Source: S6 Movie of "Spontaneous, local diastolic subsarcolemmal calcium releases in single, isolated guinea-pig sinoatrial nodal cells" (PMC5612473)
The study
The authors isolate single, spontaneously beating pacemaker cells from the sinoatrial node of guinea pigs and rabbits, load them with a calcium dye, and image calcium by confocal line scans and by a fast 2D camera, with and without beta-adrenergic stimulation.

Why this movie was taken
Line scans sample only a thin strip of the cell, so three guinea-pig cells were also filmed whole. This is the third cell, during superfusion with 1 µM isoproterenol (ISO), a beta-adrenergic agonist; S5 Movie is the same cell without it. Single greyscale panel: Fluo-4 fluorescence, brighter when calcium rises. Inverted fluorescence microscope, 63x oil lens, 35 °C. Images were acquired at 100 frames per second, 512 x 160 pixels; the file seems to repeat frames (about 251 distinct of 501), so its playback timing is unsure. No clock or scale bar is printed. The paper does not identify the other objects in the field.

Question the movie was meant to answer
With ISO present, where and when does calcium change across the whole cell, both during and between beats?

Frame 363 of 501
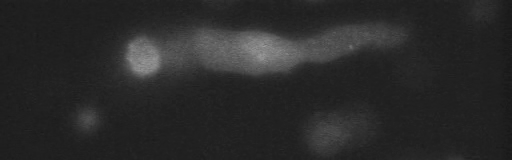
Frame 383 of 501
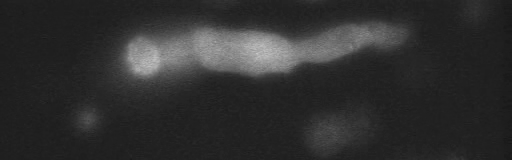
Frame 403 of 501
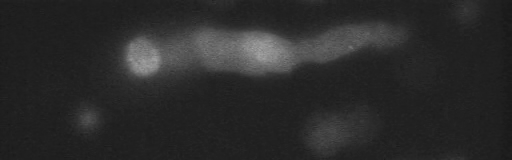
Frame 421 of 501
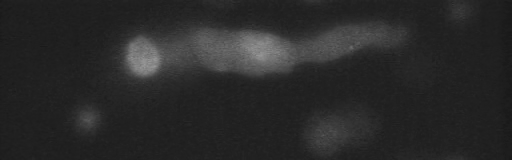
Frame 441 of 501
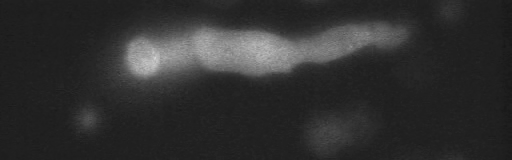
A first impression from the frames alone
One membrane-edge site releases calcium again within 0.14–0.18 s of the beat, sometimes more than once per cycle. Seen: this site flares at frame 391 (14 frames after the peak near 377), again at 415, and joins the upper-edge rise by 427. It flares again at 452–454, about 18 frames after the peak near 435, while calcium is still falling cell-wide. It was also active at 18–22, 66–67, 252 and 356. Nearly all other sites stay silent through the first half of each cycle. Known: local release can begin on the falling transient in rabbit pacemaker cells (PMC3695077). Inference: this group of ryanodine receptors may recover or refill unusually fast, or be more sensitive, and could act as a small local oscillator. The roughly 24-frame gap between 391 and 415 is only one pair, so periodicity is not shown.

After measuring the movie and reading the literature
Early calcium flares occur at many edge sites
Calcium flares at one edge spot of this pacemaker cell soon after a beat are real, but at least a dozen other places on the same cell's edge do the same, so the spot is one active member of an early round of local releases and not shown to be a specially fast oscillator.

Two needed tests cannot be run: there is no voltage or store-calcium record, so cause is untested, and the site cannot be matched in the drug-free movie. Two tests went against my wider reading: the number of early sites shrinks at stricter thresholds, and S5, the same cell without drug, shows no early flares above noise.

Between beats, pacemaker cells release small puffs of calcium near the membrane. The first reader picked one upper-edge spot that puffs within 0.14-0.18 s of a beat, sometimes twice per cycle, and proposed unusually fast recovery and a local oscillator.

The flares are real. The site brightens by 14-19% at frames 356, 391, 415 and 453, at 5-10 times local noise, as compact spots. The visible edge shifts by about one pixel only during each flare, so motion is unlikely, although I did not correct motion fully. About 10 ms per frame is supported by comparing S2 with Fig 7D.

The claimed contrast fails. Early flares occur at 33 of 50 overlapping edge sites, or 15 of 26 that do not overlap; at the strictest threshold it is 7 of 26, where simulated noise gives none. One lower-edge site flared early in five of eight beats, the chosen site in four. Its 14-frame delay is typical. Its early count does not exceed a shuffle (p=0.19). Its early-plus-late total is the highest (p=0.04, uncorrected), so a modest hot spot is plausible. Across all sites, early and late releases pair within a cycle no more than chance (8 seen, 10.6 expected).

What remains is timing in one cell. Early events occur in 8 of 8 beats, 4-9 per beat, then at most 2 per beat at 24-31 frames. Injected flares were still recovered at 83-86% in that gap. At the strictest threshold the early round is missing in 2 of 8 beats, and the late round grows mostly after 40 frames. S3, a second cell without drug, also has falling-limb flares, so the drug is not required for them, but its gap is weak.

Early releases on the falling transient are known in rabbit cells, about half of all releases (PMC3695077); a model links such premature small events to the decaying transient (PMC5562330). The source paper notes preferred sites and marks repeated releases in one band in S1 Fig, but does not plot S6 or separate early from late. Figs 1, 2 and 5 show no two-round pattern. This is a known phenomenon in a guinea-pig example; only the two-round timing deserves follow-up, with voltage recording and longer movies.

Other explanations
1) Uniquely fast or sensitive site acting as an oscillator (0.08). For: highest early+late total (p=0.04, uncorrected); at z>5 it ties for most early flares (3 beats); pairs in 3 of 8 beats. Against: delay typical; early count p=0.19; pairing over all sites not above chance (p=0.91), though pairing at this site alone was not tested.
2) Hot spot with higher release probability but ordinary recovery (0.5, compatible with the best explanation). Same p=0.04 for; marginal.
3) Motion or edge artefact (0.05). Against: compact spots of a few frames; brightness edge steady around the flares and about 1 px outward only during them. No full motion correction was done.
4) Noise or compression (under 0.03 for the named flares). Against: z 5.4-10; simulation. Compression was not simulated. Weak z~4 events are less safe: noise gave 1-7 per run.
5) Release triggered by calcium-channel reopening during repolarisation (0.2 as contributor). Cannot be tested without voltage.

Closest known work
Nearest: PMC3695077 (opened, passages), rabbit cells, 2D camera. Same: LCRs start on the descending transient, in diverse places; about half are early, smaller and shorter. Left as new: guinea-pig cell under ISO, per-site early counts, and a quiet interval between an early and a late round, not stated in the passages I read. PMC5612473 (source, opened): repeated LCRs at preferred sites, several per cycle in one band. PMC5562330 (opened, passages): model tying small premature releases to the decaying transient and incomplete filling. PMC5500000 (opened, passages): 2D LCR software, rabbit and guinea pig, with a 'Hot spots' display. PMC11592670 (opened, passages): larger receptor clusters release more readily; rabbit structure and model.

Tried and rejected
Beat-median template subtraction: hides flares that recur at one phase. Spatial-DoG detector: negative control gave 13 early and 48 late against 17 and 17. Uniform tile shuffle: upper site p=0.02 at threshold 4, 0.14 at threshold 5; includes interior tiles, replaced by perimeter shuffle. Raw sheets: contrast too low. My first statement that two thirds of edge sites flare early used overlapping sites and one threshold; narrowed after a check. My first reading of S3 as a similar dip was weakened by a check.

